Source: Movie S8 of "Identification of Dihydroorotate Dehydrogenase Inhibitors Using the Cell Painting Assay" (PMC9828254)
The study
The authors use image-based profiling of stained cells to look for small molecules that disturb de novo synthesis of pyrimidines, building blocks of DNA and RNA. They then follow the growth of treated cells with and without added metabolites. Uridine supplied in the medium can be turned into pyrimidine nucleotides without the de novo pathway.

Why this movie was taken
It belongs to a set comparing HCT116 human cells given control solvent, the reference inhibitor brequinar or test compounds, each with or without uridine. Here the cells should have 10 µM compound 7 plus 100 µM uridine. Single panel, greyscale live imaging in an IncuCyte, no fluorescent marker. Cells were seeded the day before treatment. The methods give one image every 2 h for 96 h; the printed clock runs from day 0, 0:00 to day 2, 1:00 in the usable frames. Field 1.70 x 1.27 mm; scale bar 300 µm.

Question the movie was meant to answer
How does the area covered by cells change over time when compound 7 and uridine are both present?

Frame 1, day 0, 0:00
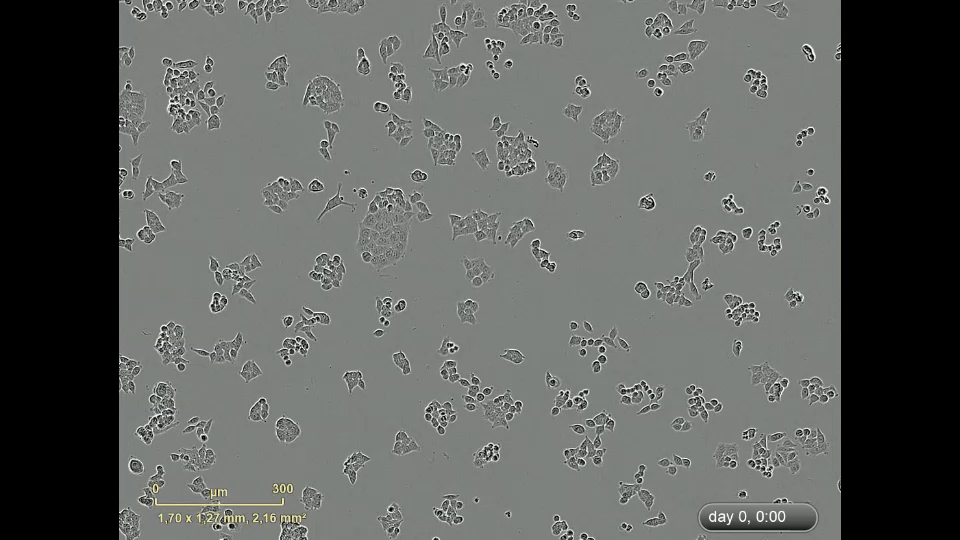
These HCT116 colorectal carcinoma cells are epithelial and grow as adherent islands: each cell grips the substrate, spreads, divides, and its daughters tend to stay attached to their neighbours. Every division needs pyrimidine nucleotides for DNA, RNA and the activated sugars used in glycosylation and membrane synthesis. Proliferating cells normally make much of this supply de novo, with CAD, mitochondrial DHODH and UMPS building UMP; brequinar blocks DHODH. Cells can also import uridine and phosphorylate it to UMP through uridine-cytidine kinase, bypassing those steps, and uridine reverses brequinar's growth block in other cultures [PMC1977736]. If compound 7 only starves cells of pyrimidines, 100 µM uridine should let the islands expand; slow growth would suggest another effect or incomplete rescue.

At clock zero cells cover about a quarter of the substrate, so space is not yet limiting. They sit in many small groups and a few larger, flat, cohesive islands. The paper's companion cultures start sparser, near a tenth covered, and reach this density about 25-30 h later, so this clock probably does not start at drug addition; denser seeding is the alternative. Some cells are spindle-shaped, and many are compact and bright-edged, probably incompletely spread, mitotic or unhealthy. No drug or uridine effect can be read from one frame.

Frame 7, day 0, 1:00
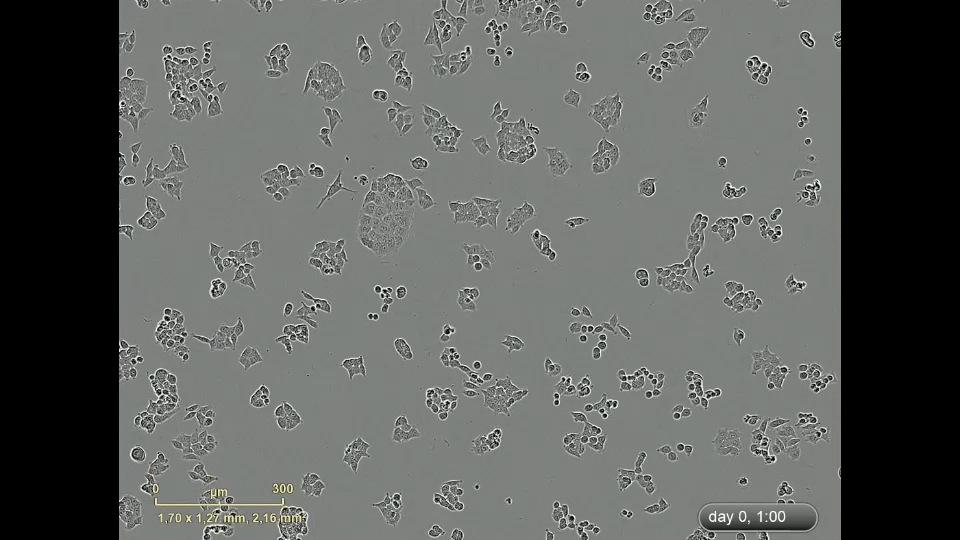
The islands are remodelling locally without yet gaining area. Within single clusters, some cells flatten and push out pointed edges while others round up. The largest island keeps nearly the same outline, but a cell on its lower margin probably divides: at 0:00 it is a smooth sphere crossed by a dark bar, like chromosomes lined up at metaphase, and by 1:00 two low cells lie side by side there. The small rounded cells at the island's upper end flatten into the sheet. A compact four-cell island nearby develops clefts and small edge projections, consistent with actin-driven protrusion and shifting cell-cell tension.

Below and to the right of the large island, a spread, lens-shaped cell is replaced by a pair of small round cells, probably new daughters, though two neighbours rounding or moving together would look similar. Two early divisions say little about compound 7, because these cells could have replicated their DNA before any nucleotide shortage took hold.

Coverage stays at about 25%, and no widespread detachment or lysis is evident. That argues against rapid, general toxicity, but the interval is too short to test uridine rescue.

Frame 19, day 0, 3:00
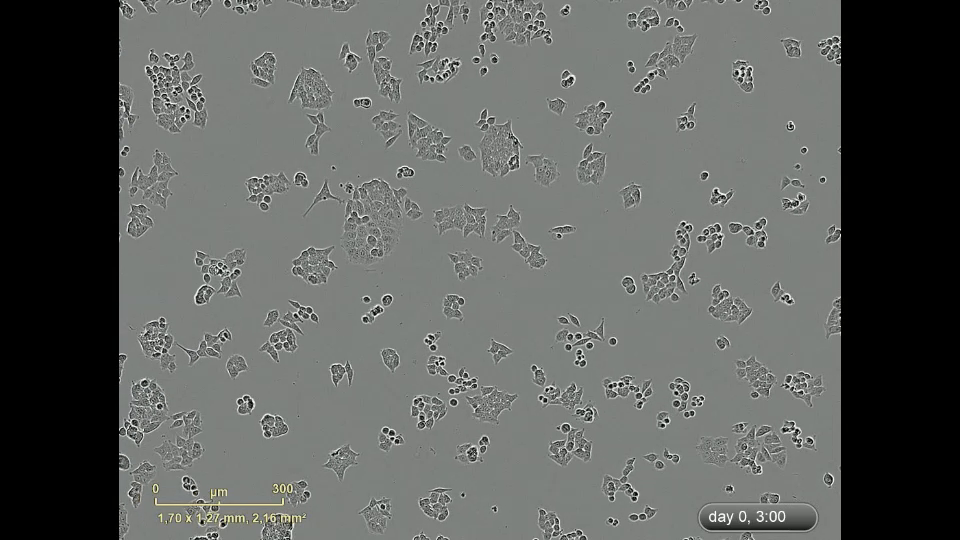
Cells in the large cohesive island are now entering mitosis. At 1:00 the sheet was uniformly flat. Two swollen, round cells then appeared near its left side, and by 3:00 smaller rounded cells lie there, probably daughters, while further cells have rounded lower in the sheet. Such rounding reflects cortical actomyosin tension and osmotic swelling, which give the spindle room. The sheet stays intact around them, fitting division rather than detachment, though without a DNA marker I cannot exclude some unhealthy cells.

Elsewhere, spreading is gaining ground in some groups. The compact island above and to the right of the large one flattens into a sheet with blurred cell borders, and another below it on the left extends pointed corners. The four-cell island instead becomes lumpier, with round cells at its edge.

Spreading may therefore enlarge islands without new cells. Coverage has changed little overall, and these mitoses may draw on DNA already replicated, so rescue by uridine remains untested.

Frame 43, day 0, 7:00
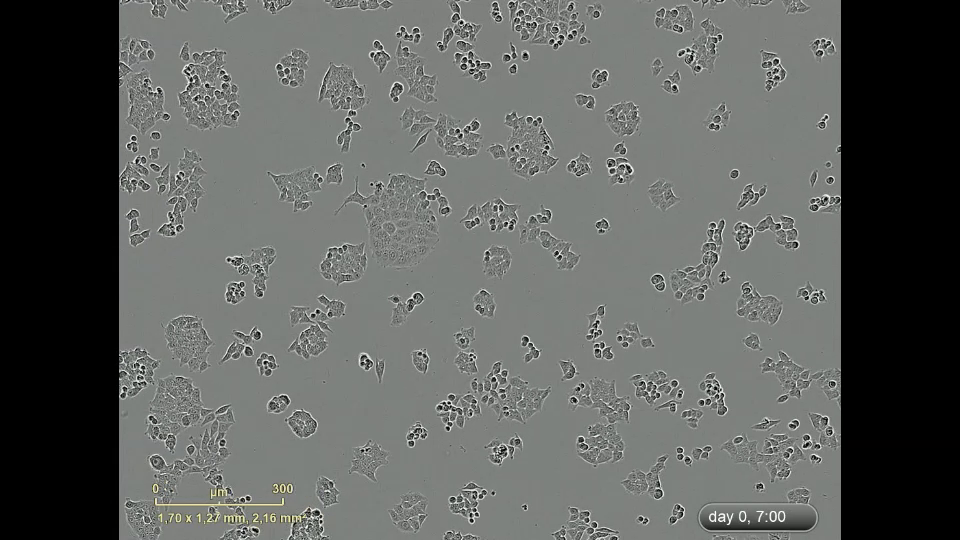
The islands are now expanding by combining division with spreading. In the large island, the rounded cells resolve into small round pairs about an hour later, and most have flattened back into an unbroken sheet by 5:00, when another cell stands rounded; by 6:00 a further row has rounded along its upper right. This return to the sheet strengthens the reading of mitosis over dying cells. The island ends modestly broader, and the long-processed cell on its left now sits close against its edge.

Spreading also adds area elsewhere. The group left of the large island turns its lower round cells into a flat sheet with a pointed, probably protrusive corner, and the loose upper-left cluster fills its internal gap as neighbours flatten and tighten contacts. Some groups lag: the lower cells of the cluster below and left stay compact, bright and lumpy, so some may be unhealthy.

On the substrate that stays in view, coverage rises from about 26% to 30%, so the gain is not merely cells drifting into the field. Uridine rescue remains unresolved, because stored nucleotides could still support this growth.

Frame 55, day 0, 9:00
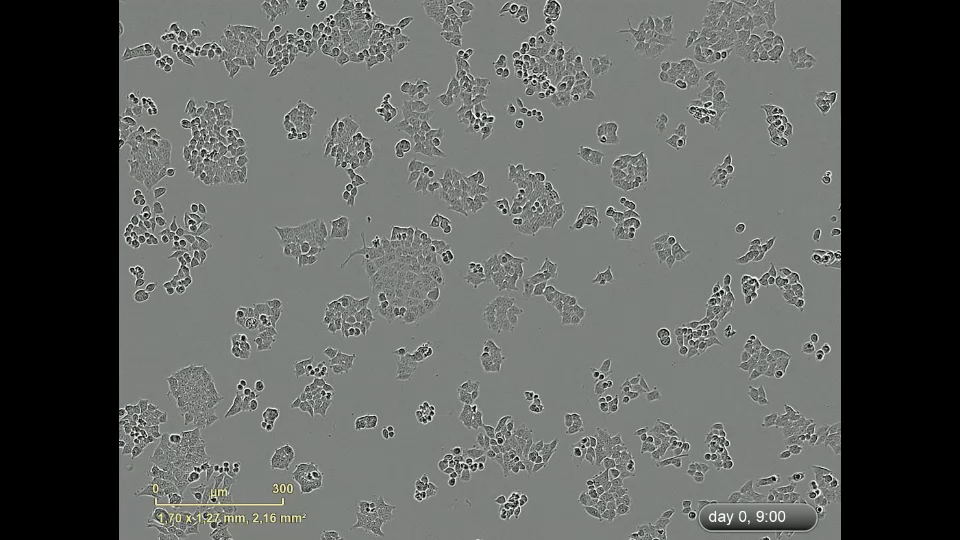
Division continues in the large island, now as a small burst. By 8:00 two pairs of rounded cells stand in the middle of the sheet and two large round cells at its lower margin. By 9:00 the central pairs have flattened back into the sheet, while smaller paired cells, probably new daughters, lie where the lower ones had rounded. Close timing within one island may reflect shared ancestry. The long-processed cell nearby has merged its body into the sheet margin, keeping its process.

Below this island, an isolated spindle-shaped cell gives way to a small round pair, probably by division, as its rounded neighbours flatten into a compact patch. Rounding remains uneven: the island above and left gains many bright cells along one side, which could be mitotic, retracting or unhealthy.

Cells dividing now probably finished some DNA replication after clock zero, so nucleotide supply is not abruptly blocking them, although residual pools could still explain this. The field jumps by about 0.14 mm at 9:00 and brings in denser groups, but the substrate visible before and after still goes from about 30% to 34% covered, so growth continues.

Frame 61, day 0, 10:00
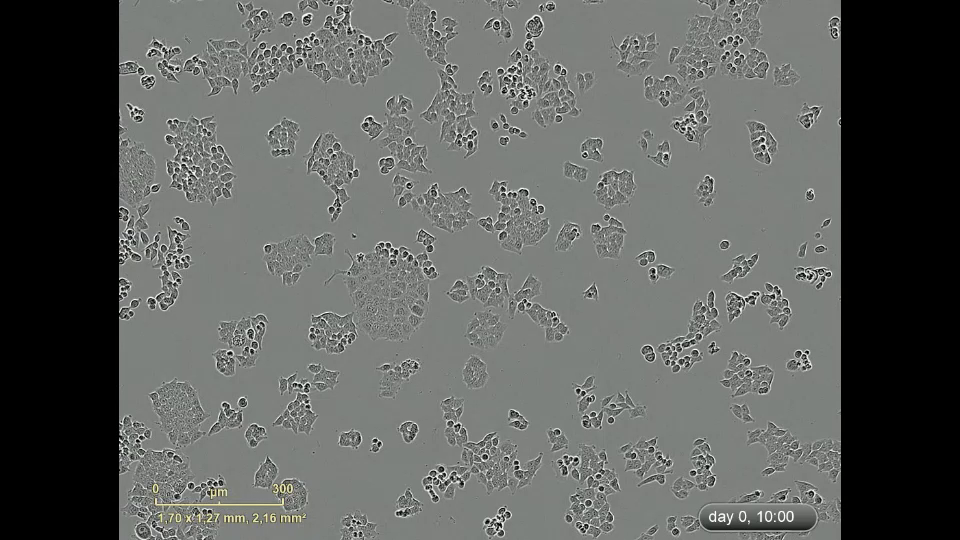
Rounding in the large island is reversible and moves from place to place. The small paired cells at its lower margin have flattened back into a smooth sheet, as daughters do when they rebuild adhesions after mitosis. Along the upper margin, where angular, mostly spread cells stood an hour ago, a row of small rounded cells now appears. Some sit in pairs and are probably new daughters, but so many at one edge could also include cells retracting together as marginal adhesion or tension changes.

The same turnover runs through neighbouring islands. In the one above and to the right, the central round trio spreads back into the sheet while other cells round along its edge. The little group just right of the large island loses its bead-like cells and spreads into broader, pointed ones.

Most of these rounded cells therefore recover rather than die, and no broad detachment follows. Recovery shows viable, adhesive cells, but ten hours cannot separate uridine rescue from residual nucleotide pools.

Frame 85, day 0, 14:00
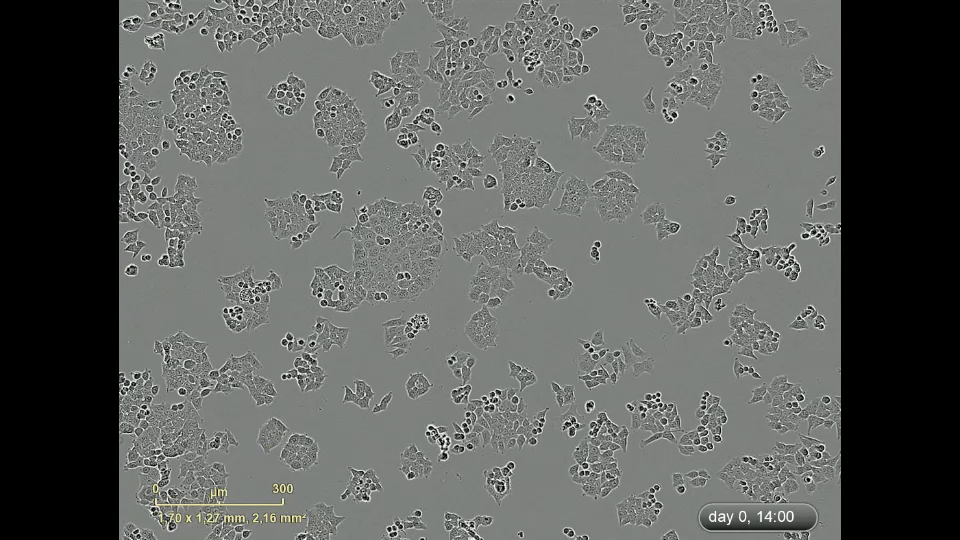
The islands are now consolidating: neighbouring groups spread into the gaps between them and become continuous sheets. The large island has broadened and touches the compact group at its lower left, and the two groups to its right have closed their gap. Intercellular adhesion, probably through E-cadherin, would hold such contacts once protruding edges meet.

The row of rounded cells along the large island's upper margin has largely flattened over these four hours, which fits daughters respreading or a transient retraction, not loss. Toward the upper left, an island of angular cells separated by clefts has become a smoother sheet, and the straggling cells below it have gathered into a more cohesive patch. Meanwhile the flat patch beside the group left of the large island has become a chain of small rounded cells, at least some probably daughters.

Coverage is visibly rising, although part of the gain is spreading. Continued expansion is compatible with uridine rescue, but cannot demonstrate it without the no-uridine comparison.

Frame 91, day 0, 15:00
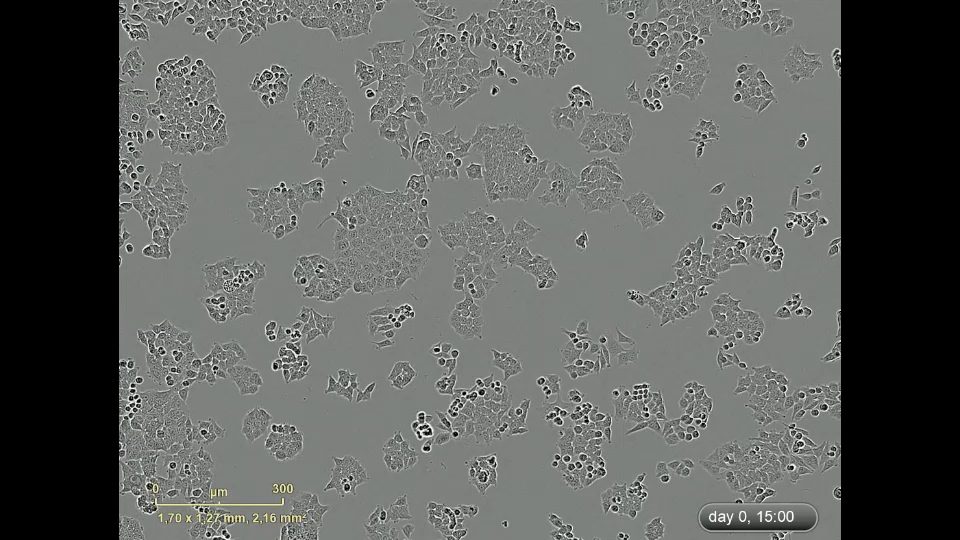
The islands keep joining and sealing. The compact group at the large island's lower left closes the small gap inside it as its cells spread over the free substrate, probably by actin-driven protrusion. A little above and to the right, a formerly separate round cell flattens between two islands and helps bridge them.

The oval island to the upper left loses its rounded central pair and edge cell into a smooth sheet, and two paired cells near the middle of the large island's lower half do the same, which fits post-mitotic respreading. The beaded chain beside the group left of the large island also spreads into broader cells, supporting the view that many of its cells were viable.

Not every rounded cell recovers. One on the large island's upper-left margin turns lumpy, perhaps blebbing or dying, and a swollen, granular cell in the island below and left persists. Such isolated cells do not indicate general toxicity, and one hour cannot reveal a growth rate.

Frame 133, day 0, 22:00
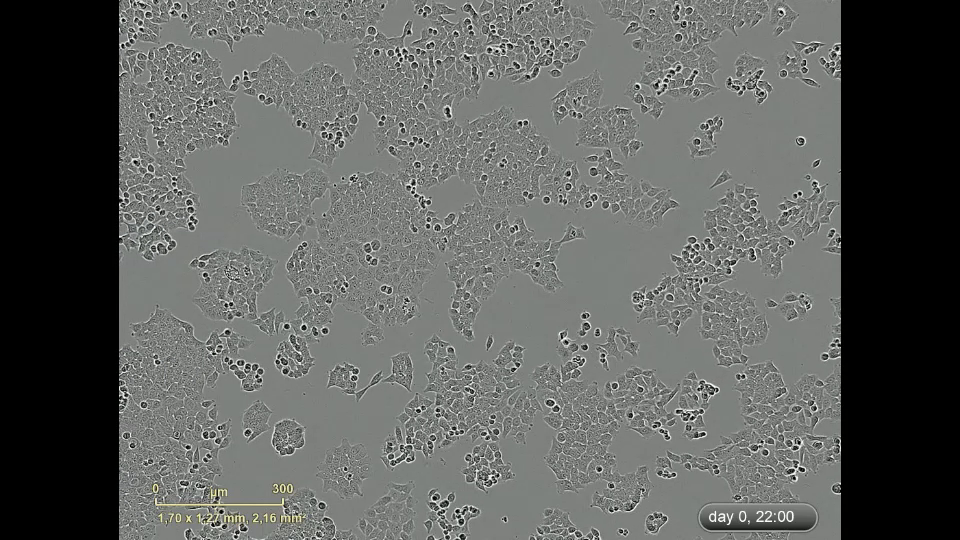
The population is now shifting from separate islands to connected sheets, and coverage climbs from about 47% to 64% on the same substrate. The large island joins the group on its left along their lower edges, leaving a cleft between them above, and joins its lower-left and right-hand neighbours; the lower-centre clusters also broaden and merge. Sheets this much larger without obvious thinning of their cells probably also contain more cells.

Division persists: a pair of large round cells stands in the middle of the large sheet at 22:00. Near the lower centre, an island studded with rounded cells flattens into a smooth sheet over several hours, again favouring recovery over death. Recovery is uneven. The curved island beside it rounds strongly around 18:00 and keeps bright clumps, while a loose group above disperses into round cells, leaving fewer behind; some may have joined the sheet below, others detached.

In HCT116, 22 hours is roughly one cell cycle, so residual pools become a weaker explanation. They are not excluded: two companion cultures whose growth later stalls also expand through their first day, with doubling times near 20 h. Uridine salvage is plausible, as is weak inhibition.

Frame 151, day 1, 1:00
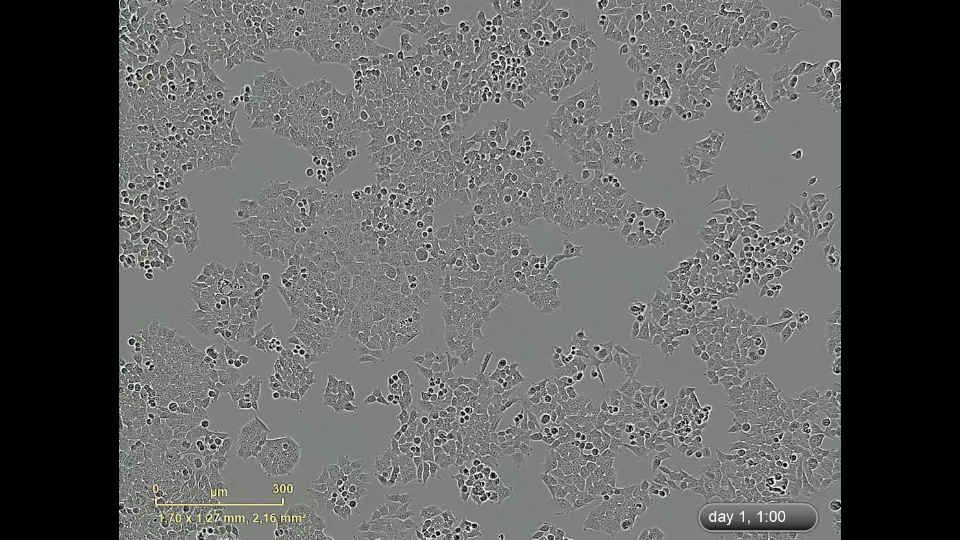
The islands are turning into a continuous epithelium as advancing margins meet and new contacts seal the gaps between them. The cleft between the upper parts of the large sheet and its left-hand neighbour narrows and closes by 1:00. The gap along the large sheet's upper right closes too.

A lumpy, compact islet at lower left flattens within an hour, then broadens until it touches its neighbour, an increase in area that needs no division. Rounded cells come and go in the sheets: the pair in the middle of the large one flattens, while others appear elsewhere, probably a mix of mitosis and brief retraction. Above the lower-centre sheet, much of the loose, rounded group has respread, which weakens my suspicion of detachment there. A few bright clumps remain. The persistent granular cell changes too: a clear, round space opens inside it, probably an enlarging vacuole or fluid-filled pocket.

Coverage goes from about 64% to 72% in these three hours without slowing, compatible with uridine salvage, though not proof of it.

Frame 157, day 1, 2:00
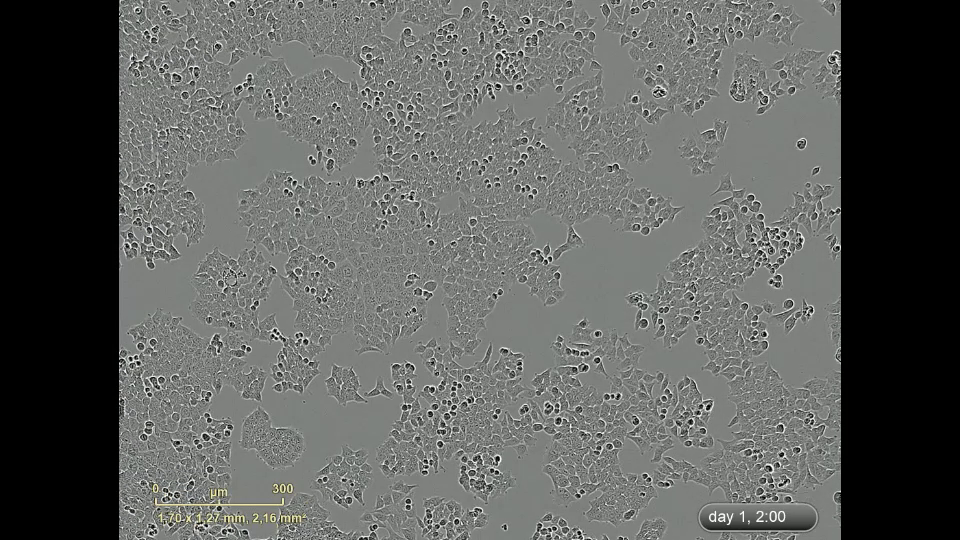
Cells round and respread within an hour while the islands' margins creep forward, taking coverage from about 72% to 75%, the same hourly pace as before. At the right-hand tip of the central sheet, a ring of cells closes its inner gap as they spread inward, leaving two round cells on the margin. At the lower right, a crowded, bright-edged clump loosens and partly flattens, so many of those cells were still adhesive.

New rounding accompanies this recovery. Beside the spindle-shaped cells near the right edge, a spread cell becomes a large smooth sphere, and another does so just below the lumpy clump on the right-hand island's left margin. Both probably are entering mitosis, though retraction could look similar. That lumpy clump persists and may contain dying cells.

If these are mitoses, cells still reach division after 26 hours, which fits uridine salvage. Weak inhibition remains an alternative.

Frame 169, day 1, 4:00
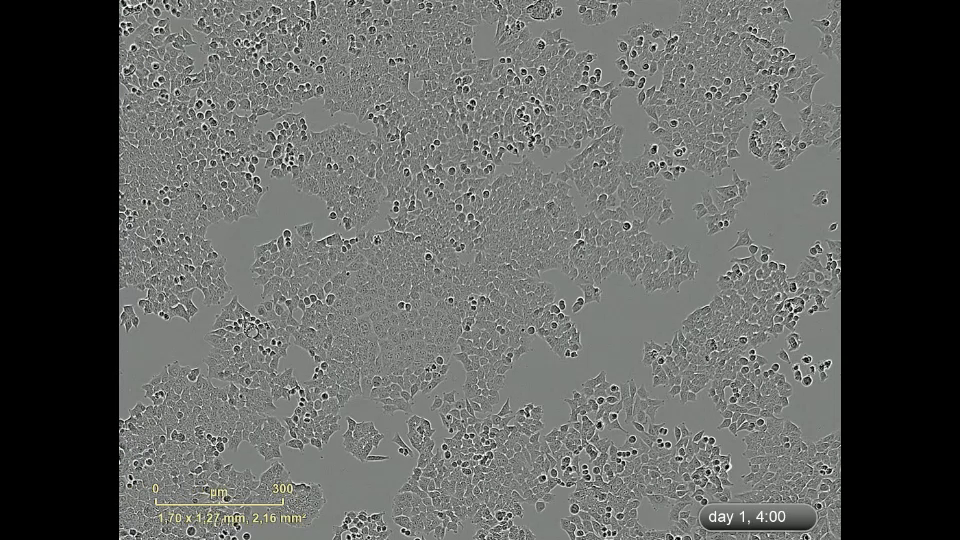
Recovery of rounded cells now dominates at the margins of the right-hand island. The crowded, bright-edged cells on its upper right are still beaded together at 3:00, but by 4:00 many have flattened and rejoined the sheet. On the opposite margin, the smooth sphere below the lumpy clump gives way to a small round pair and then mostly spread cells, which strengthens the reading of division. Flat, pointed cells now surround the clump itself, yet its granular core persists and may still be dying.

The group near the right edge behaves differently. Its sphere is still round at 3:00, and by 4:00 its spindle-shaped neighbours have rounded too. That makes my mitosis reading there less secure: several cells may be retracting, perhaps alongside a division.

Cells apparently still divide and respread at 28 hours, consistent with uridine salvage. A field shift of about 0.13 mm brings denser sheet into view, but the substrate visible throughout still gains, from about 75% to 80% covered in two hours.

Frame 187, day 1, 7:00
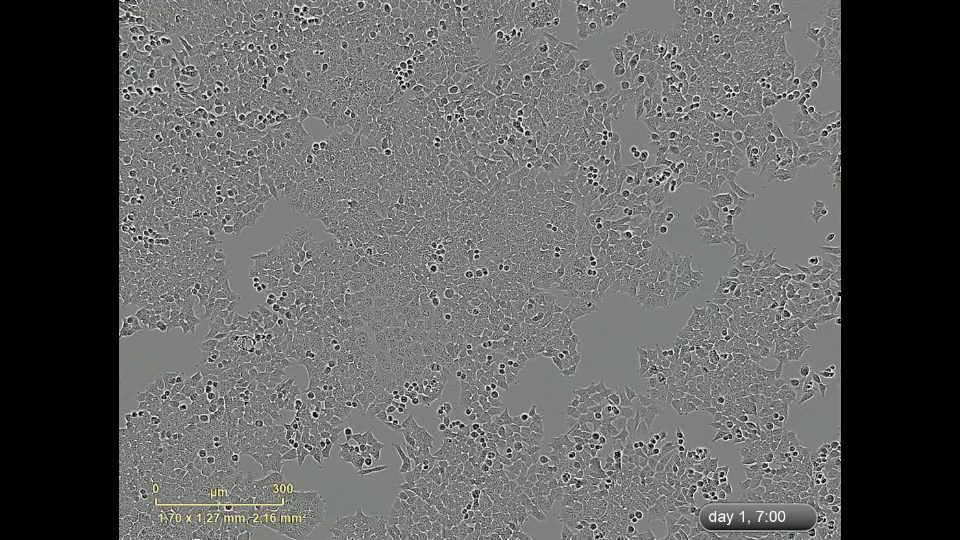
The separate sheets are now joining, and because the field at 7:00 nearly matches that at 4:00, the gain in coverage can be read. In the upper-right gap, a small island extends pointed margins until by 6:00 it touches the sheet above and a star-shaped cell below. By 7:00 they bridge toward the right-hand island. The curved island above it also joins its neighbour. Such links probably combine actin-driven protrusion with new cadherin contacts, and need no division themselves.

Much of the cleft between the upper-left sheets also seals, and the beaded group at the lower centre flattens. Round pairs keep appearing, including a cluster between the central and upper-right sheets that grows by 6:00 and partly persists. These are probably mitoses mixed with retracting or loosely attached cells. In the group near the right edge, some cells elongate again, favouring temporary retraction there.

Thirty-one hours in, expansion continues, consistent with salvaged uridine sustaining growth, though weak inhibition remains possible.

